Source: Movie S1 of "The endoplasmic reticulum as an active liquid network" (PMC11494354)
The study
The authors combine live confocal imaging of cultured mammalian cells with simulations and calculations, to ask how the large-scale layout of the peripheral ER relates to what its individual tubules and junctions do. The peripheral ER is a network of membrane-bound tubules; the paper calls the points where tubules meet junctions, and the minimal loops they enclose polygons.

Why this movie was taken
It is the basic example of the live ER network, before any modelling. It shows part of one COS7 cell (monkey kidney line) expressing the fluorescent ER marker KDEL_mcherry; no drug or other treatment is mentioned. The single channel is displayed in green although the marker is mCherry, so green is ER. The cells have a thin periphery that typically holds a single layer of tubules. One panel, 200 frames; the printed clock runs from 0 to 62.884 s, which works out at about 0.32 s per frame. Scale bar 5 µm.

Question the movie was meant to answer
Does the arrangement of tubules, junctions and polygons change over about one minute, and if so, in what ways, where and how fast?

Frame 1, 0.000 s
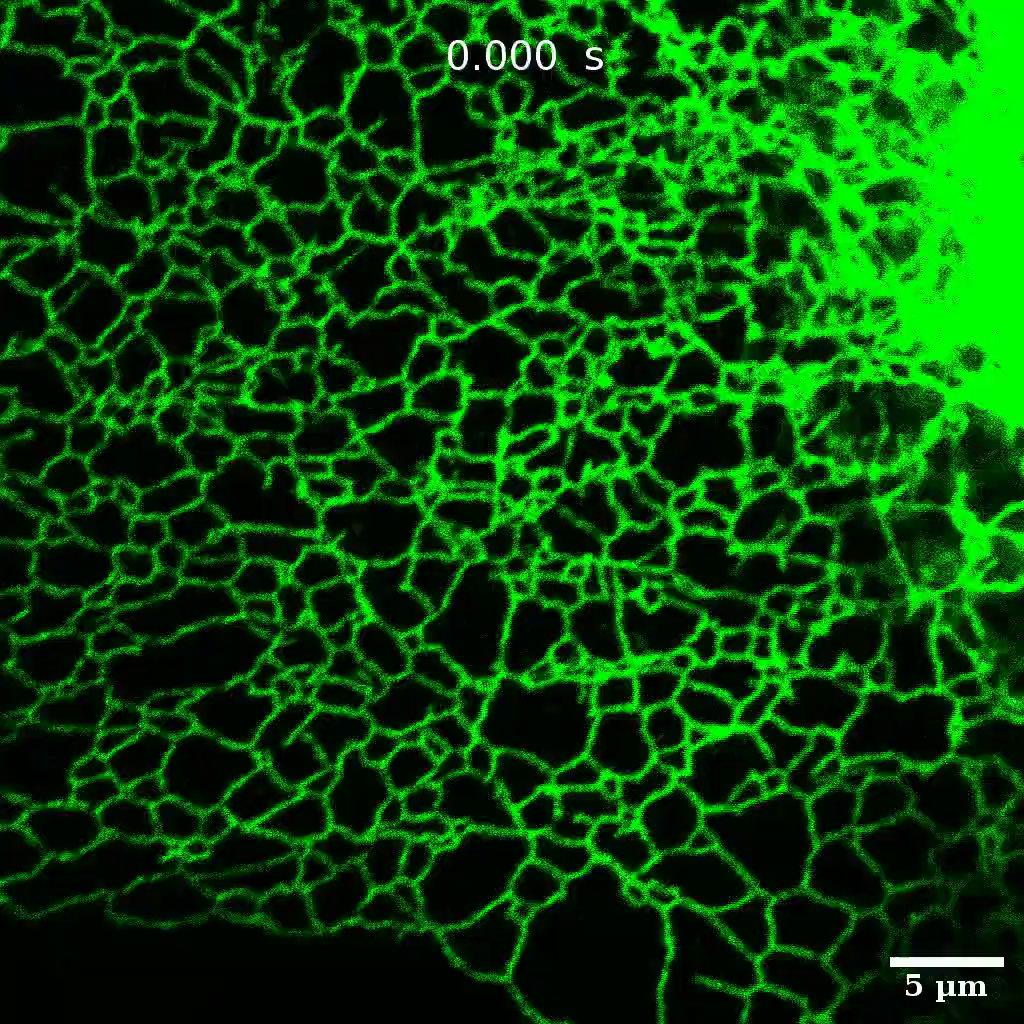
The peripheral ER of this COS7 cell is one continuous membrane compartment drawn out into tubules, and KDEL_mcherry, an ER-retained protein that should fill the lumen, traces its layout. In other work, reticulons and REEPs keep the tubules curved, atlastins fuse a tubule into its neighbour to make a junction, and motors or growing microtubule ends pull out new tubules. Membrane tension opposes this by shortening tubules, sliding junctions and closing small polygons. The movie asks how far such local events rearrange the whole network in about a minute, in an apparently unperturbed cell.

At the start the network is intact and well connected. Most junctions join three tubules, often at wide angles, as expected if tension is roughly balanced there. Polygon size varies widely, from under 1 µm to several µm across, with tight clusters beside open loops, so the network is far from a uniform honeycomb. A few tubules seem to end freely inside polygons; they could be growing, retracting or leaving the focal plane. Toward the presumed cell centre the signal merges and saturates, probably because thicker cytoplasm holds stacked tubules and sheets, so individual junctions can be followed only in the thin periphery. One frame cannot show which tubules are stable.

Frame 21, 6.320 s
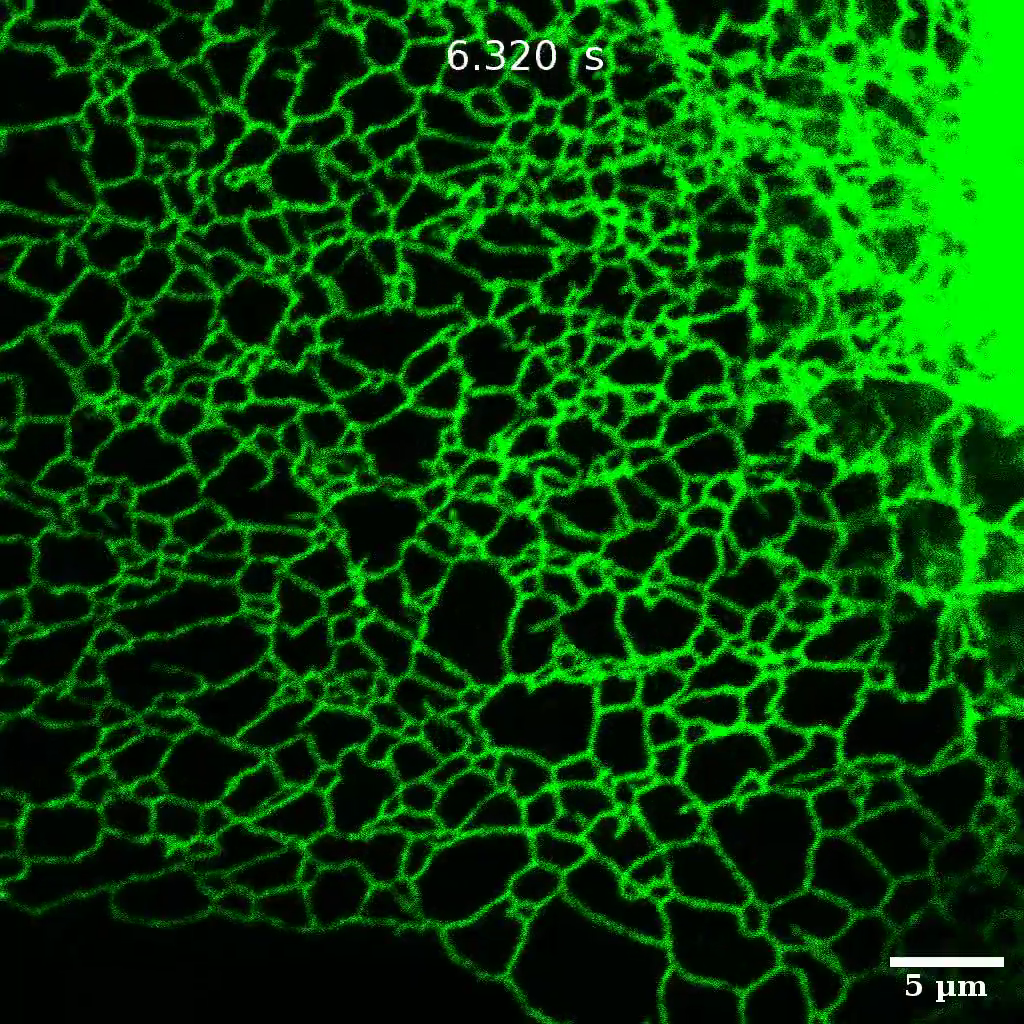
The peripheral ER is remodelling continuously, and about 6 s is already enough to redraw many polygons while the network as a whole stays connected. The clearest event is one growing tip near the lower cell edge. A free-ending tubule crosses the gap of just over 1 µm to the wall facing it by about 0.6 s. Instead of stopping there, the tip passes the wall and runs on across the large open polygon beyond, joining its far side by about 2.5 s and dividing the space. It covers 6 to 7 µm at roughly 2.7 µm per second and leaves a junction where it crossed. That suggests the tip is hauled along a track lying under both polygons. In other cultured cells such sliding along existing microtubules, usually by kinesin-1, is the main form of ER movement (PMC7090928); no microtubule is labelled here.

Nearer the cell centre, a polygon nearly 4 µm wide stays open until about 4 s, then a tubule tip enters it and it is partitioned by 6.3 s. Small polygons in the dense clusters reshape too, so many cannot be matched one to one, probably through junction sliding and ring closure. Other cell-edge tubules and several large polygons persist, so turnover is uneven.

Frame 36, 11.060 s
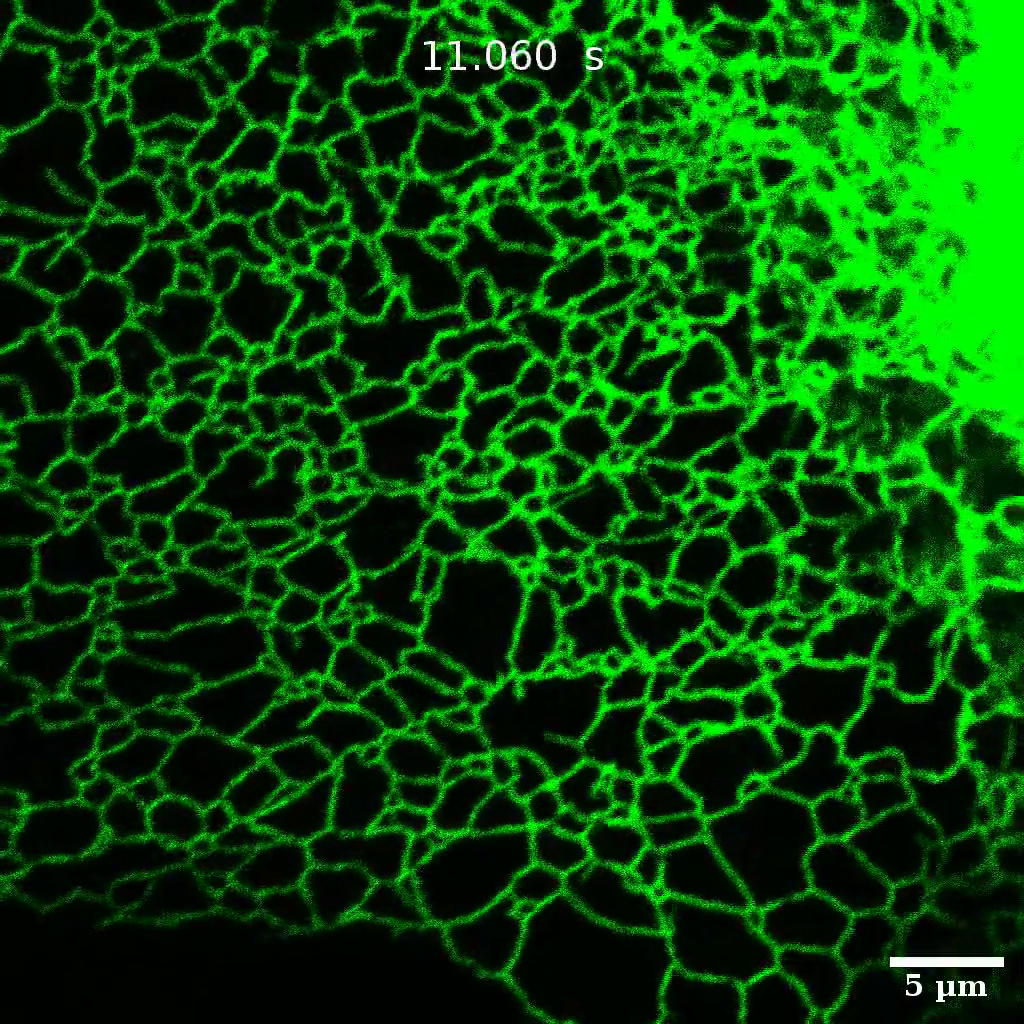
The peripheral ER sends out new tubules from the sides of existing ones, so its polygons are redrawn without the network visibly thinning or breaking up. South of the thick tubule bundle in the lower half of the network, the side wall of a 5 µm polygon is drawn into a kink at about 10 s. A tubule then buds from the kink and points into the open space, reaching 1.5 to 2 µm by 11 s. The wall keeps its connection to the junction below, though that segment becomes faint, so this is sprouting rather than detachment. A kink that forms before the sprout suggests an outward pull on the wall, probably by a motor on a microtubule. Just across the bundle, a tubule now crosses another open polygon where only a short free end projected before, which is consistent with extension and fusion.

Nearer the cell centre, shared walls shift and a narrow loop about 2 µm long appears late in the interval, suggesting junctions sliding or a tubule being pulled sideways.

Large polygons along the lower edge keep their outlines, and a free-ending tubule far from the cell centre barely changes. A free end is therefore not necessarily growing or retracting: some are paused, perhaps tethered to microtubules.

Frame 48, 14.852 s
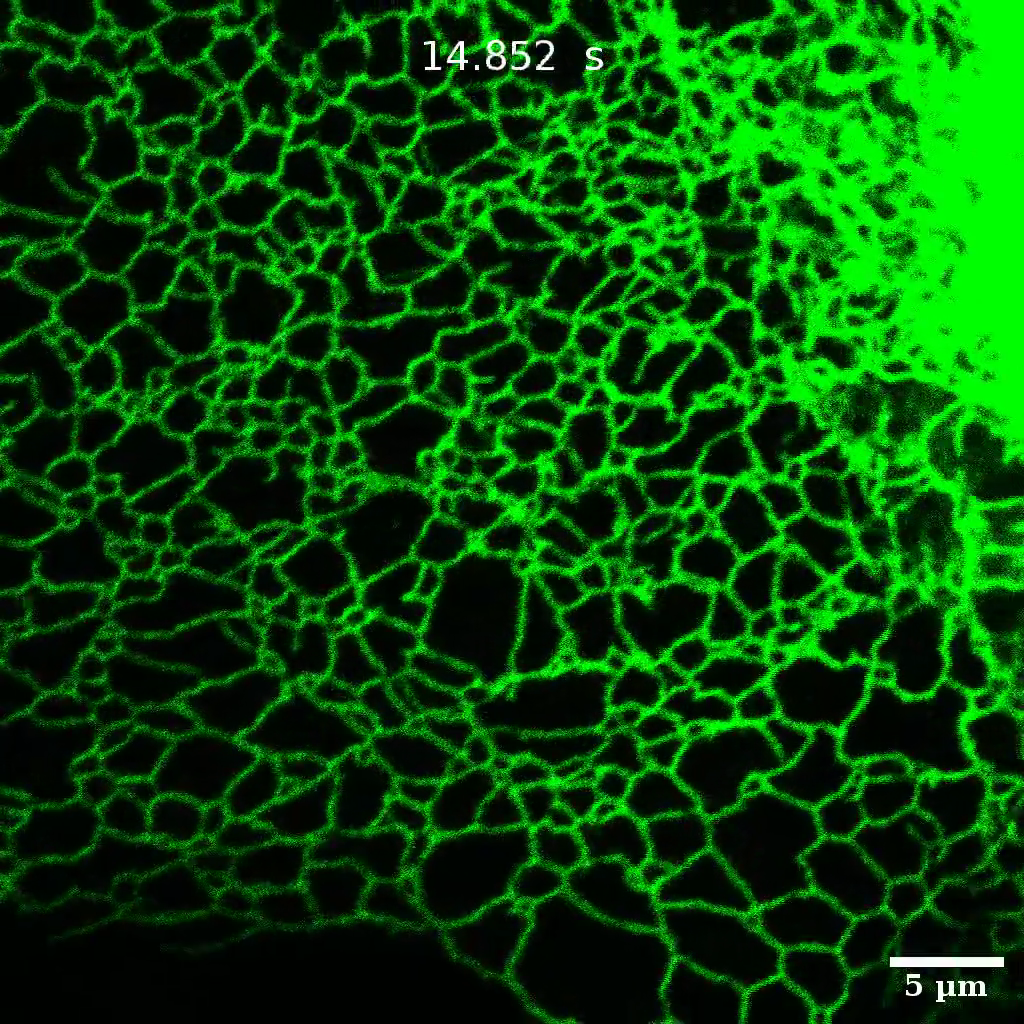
The ER carries its new sprout right across the polygon, dividing an open space. South of the thick bundle, the free end seen at 11 s lengthens steadily until it reaches the opposite wall at about 13 s. It covers roughly 3 µm in about 2 s, so the tip was probably pulled by a motor or growing microtubule end and then fused by atlastin. Just below, a second tip crosses the remaining gap in the opposite direction at about 12.5 to 13 s and joins the wall from which the first had sprouted. Two nearly parallel bridges therefore form within a second of each other, as expected if both follow the same local tracks, though none is labelled.

Closer to the cell centre, another open polygon gains a crossing tubule, while the nearby narrow loop gives way to a smaller polygon about 1 µm across, consistent with tension shortening its walls.

Meanwhile the free end far from the cell centre still barely moves, and the large polygons at the lower edge and north of the bundle persist. Remodelling therefore remains local, with active tubules beside paused ones.

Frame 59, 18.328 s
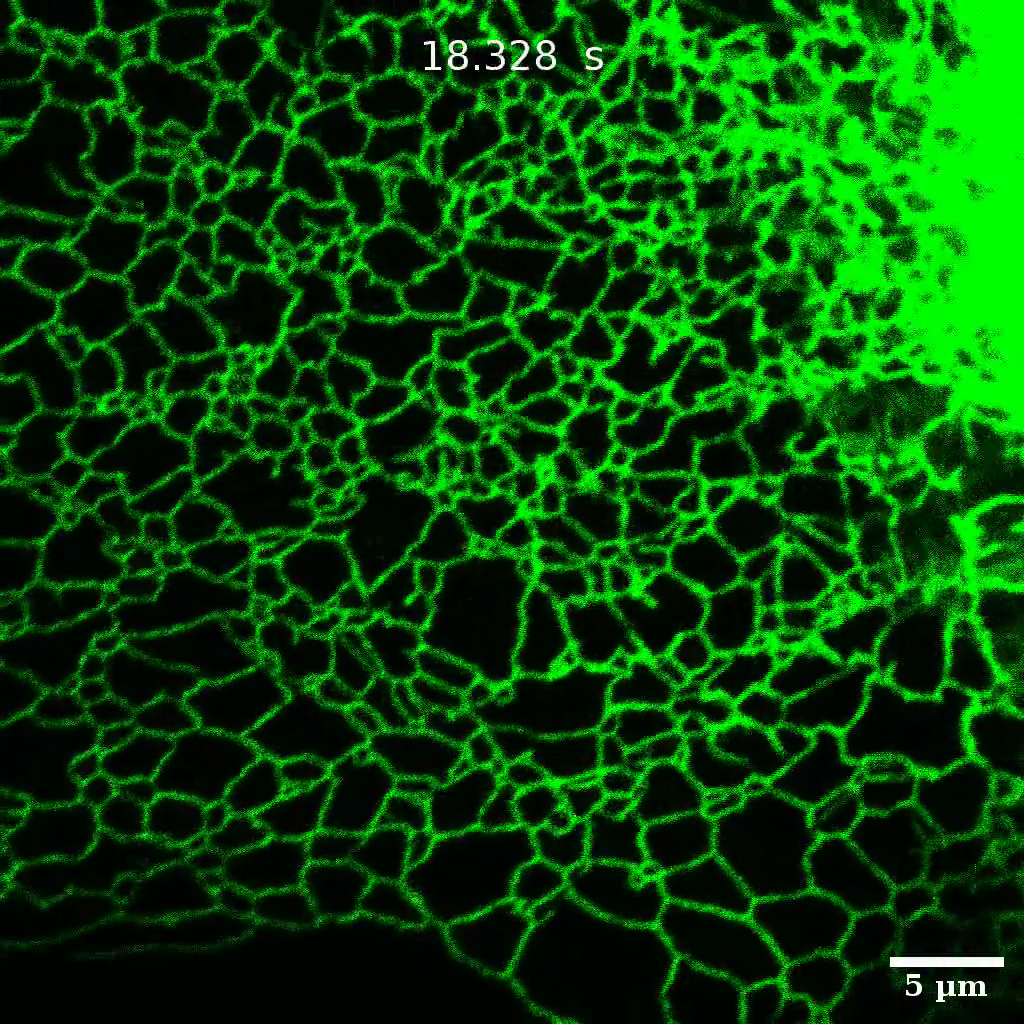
The ER undoes connections about as readily as it makes them, with partition and opening again occurring a few micrometres apart. Nearer the cell centre, a tubule that ended freely inside a roughly 4 µm polygon becomes a short stub, shortening by about 1 µm. This is probably membrane tension pulling it back after its tip failed to fuse or lost its motor. Close by, a long open polygon with a short free end inside acquires straight cross-tubules, consistent with rapid pulling and fusion.

South of the thick bundle, near the earlier extension, two tubules now end freely in open space where a wall had looked continuous, while the adjacent polygon gains a crossing tubule. Some new bridges may therefore last only seconds, although drift out of focus could mimic breakage.

The large lower-edge polygons and the paused free end far from the cell centre persist. Dense clusters reshape too much to match individual junctions, yet the network stays connected.

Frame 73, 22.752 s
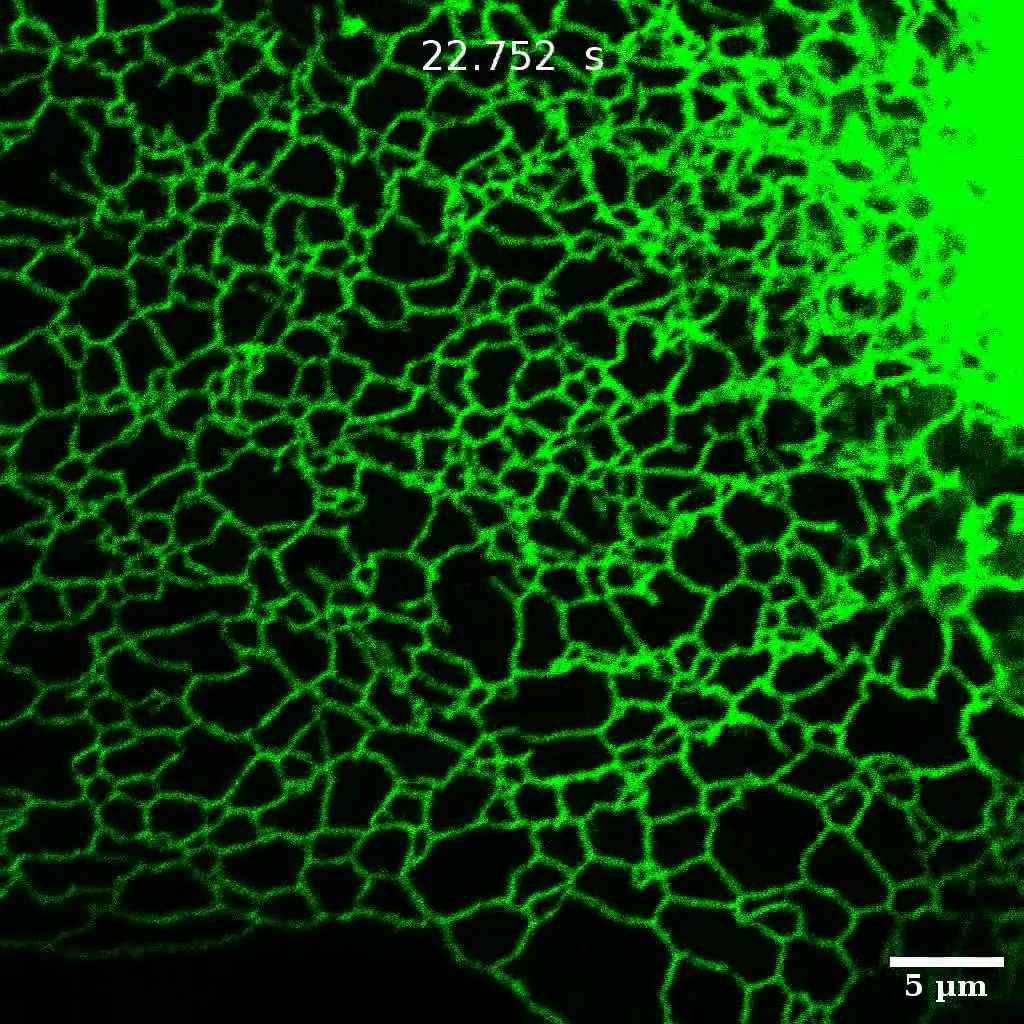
The ER now remodels a lower-edge region that had looked fixed since the first seconds. A bud appears on the wall of a small polygon there at about 20 s and crosses the neighbouring space, roughly 2 µm, within a second. Its tip then turns sharply and runs back alongside the wall it has reached, meeting an existing junction by 22.8 s. The result is a tubule loop about 2.5 µm long that subdivides the space. A growing tip made this loop, so sideways splitting of an existing tubule is not needed, and the sharp turn suggests that the tip changed tracks, probably from one microtubule to another. Large polygons are therefore not static; they turn over slowly.

Opening continues too. In the dense network near the cell centre, an oval polygon opens and lengthens to roughly 3 µm, probably as junctions slide apart or a cross-tubule is lost. South of the thick bundle, the two free ends have gone and closed polygons occupy their place, so they lasted only seconds, whether they retracted or fused.

The large polygon north of the bundle survives, but a bud on its side wall at about 21.8 s has grown into a free-ending tubule of 1 to 1.5 µm, aimed at the upper wall. The free end far from the cell centre remains paused.

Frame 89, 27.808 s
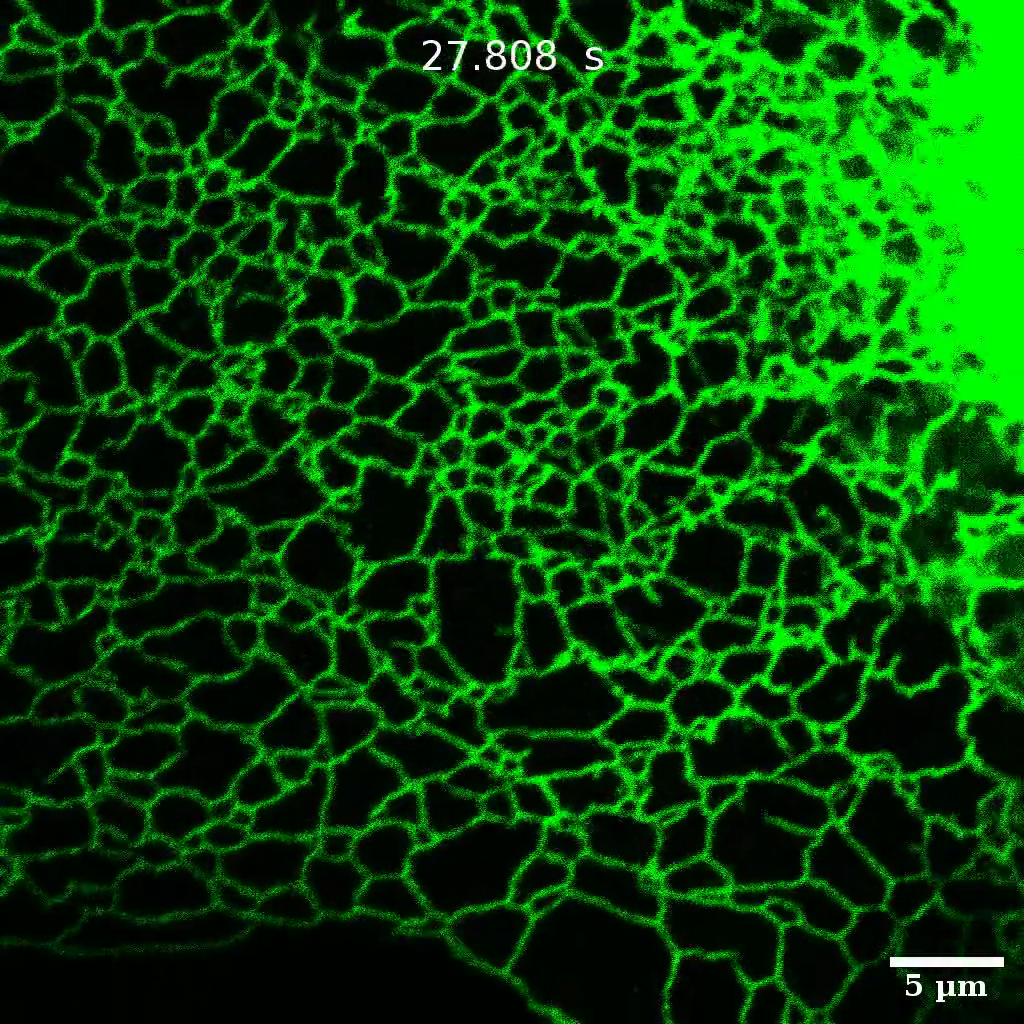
The ER completes one projection, lets its product collapse, and sends out another. North of the bundle, the free end noted at 22.8 s reaches the upper wall within about half a second and encloses a slit less than 1 µm wide. That slit closes by about 25 s, leaving the polygon undivided. The projection thus seems to have fused and then merged with the wall beside it, as expected if tension draws neighbouring tubules together. Near the lower edge, a short bud on an intact wall at about 25 s becomes a tubule about 2 µm long within a second or so and then stays unfused, so this is a new extension.

The tip that built the 2.5 µm lower-edge loop does not stop at the junction it met. It passes it and runs about 3 µm along the underside of an existing tubule to the next wall by about 26 s. The two parallel tubules then draw together, while the loop shrinks to a ring about 1 µm across, consistent with junctions sliding toward closure. Nearer the cell centre, a polygon about 2.5 µm wide stays open until nearly 27 s, then gains a crossing tubule within about a second. Nearby, a slot between parallel tubules lasts only a few seconds.

The distant free end is still paused, and the network stays connected.

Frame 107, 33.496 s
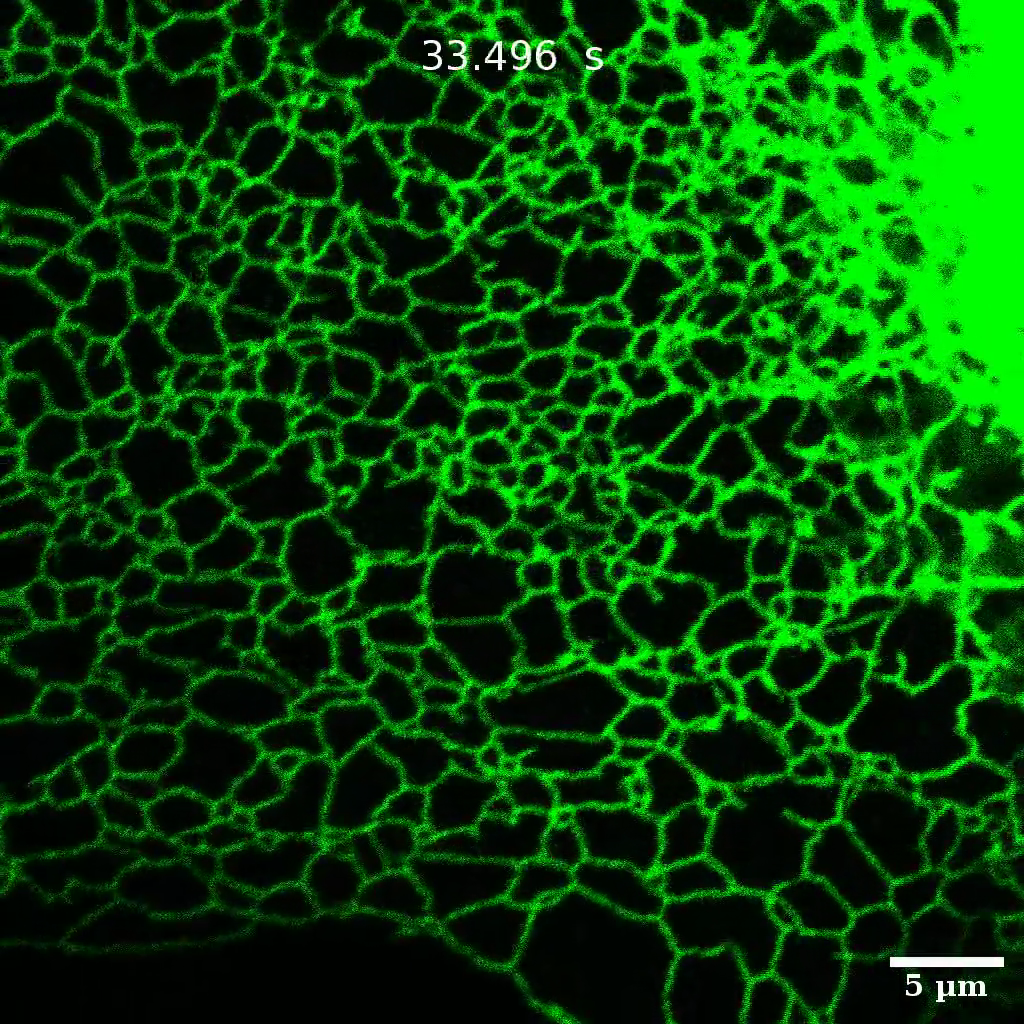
The ER partitions two of its longest-lived open polygons by growing tubules across them, further softening the idea that large polygons are fixed. North of the bundle, a bud on the side wall lengthens across the polygon from about 28 s and reaches the opposite wall by about 33 s, giving a bridge nearly 4 µm long at somewhat under 1 µm per second. At the lower edge, a straight tubule of roughly 4.5 µm crosses another large space much faster, advancing by more than 3 µm between about 30.7 and 32.6 s. Both have a free tip that moves steadily forward, so these are extensions ending in attachment, probably by atlastin fusion. The difference in speed hints at different pulling machinery or resistance.

Ring closure proceeds nearby: the narrowed lower-edge loop is now largely a single tubule with a small ring at one end, as expected if junctions slide together under tension. The 2 µm projection at the lower edge still has not fused, and its tip has drawn back slightly.

Nearer the cell centre, walls rearrange until about 30.7 s; a triangular and an arched polygon formed by then stay recognisable for nearly 3 s, so even active regions hold some shapes briefly. The distant free end remains paused.

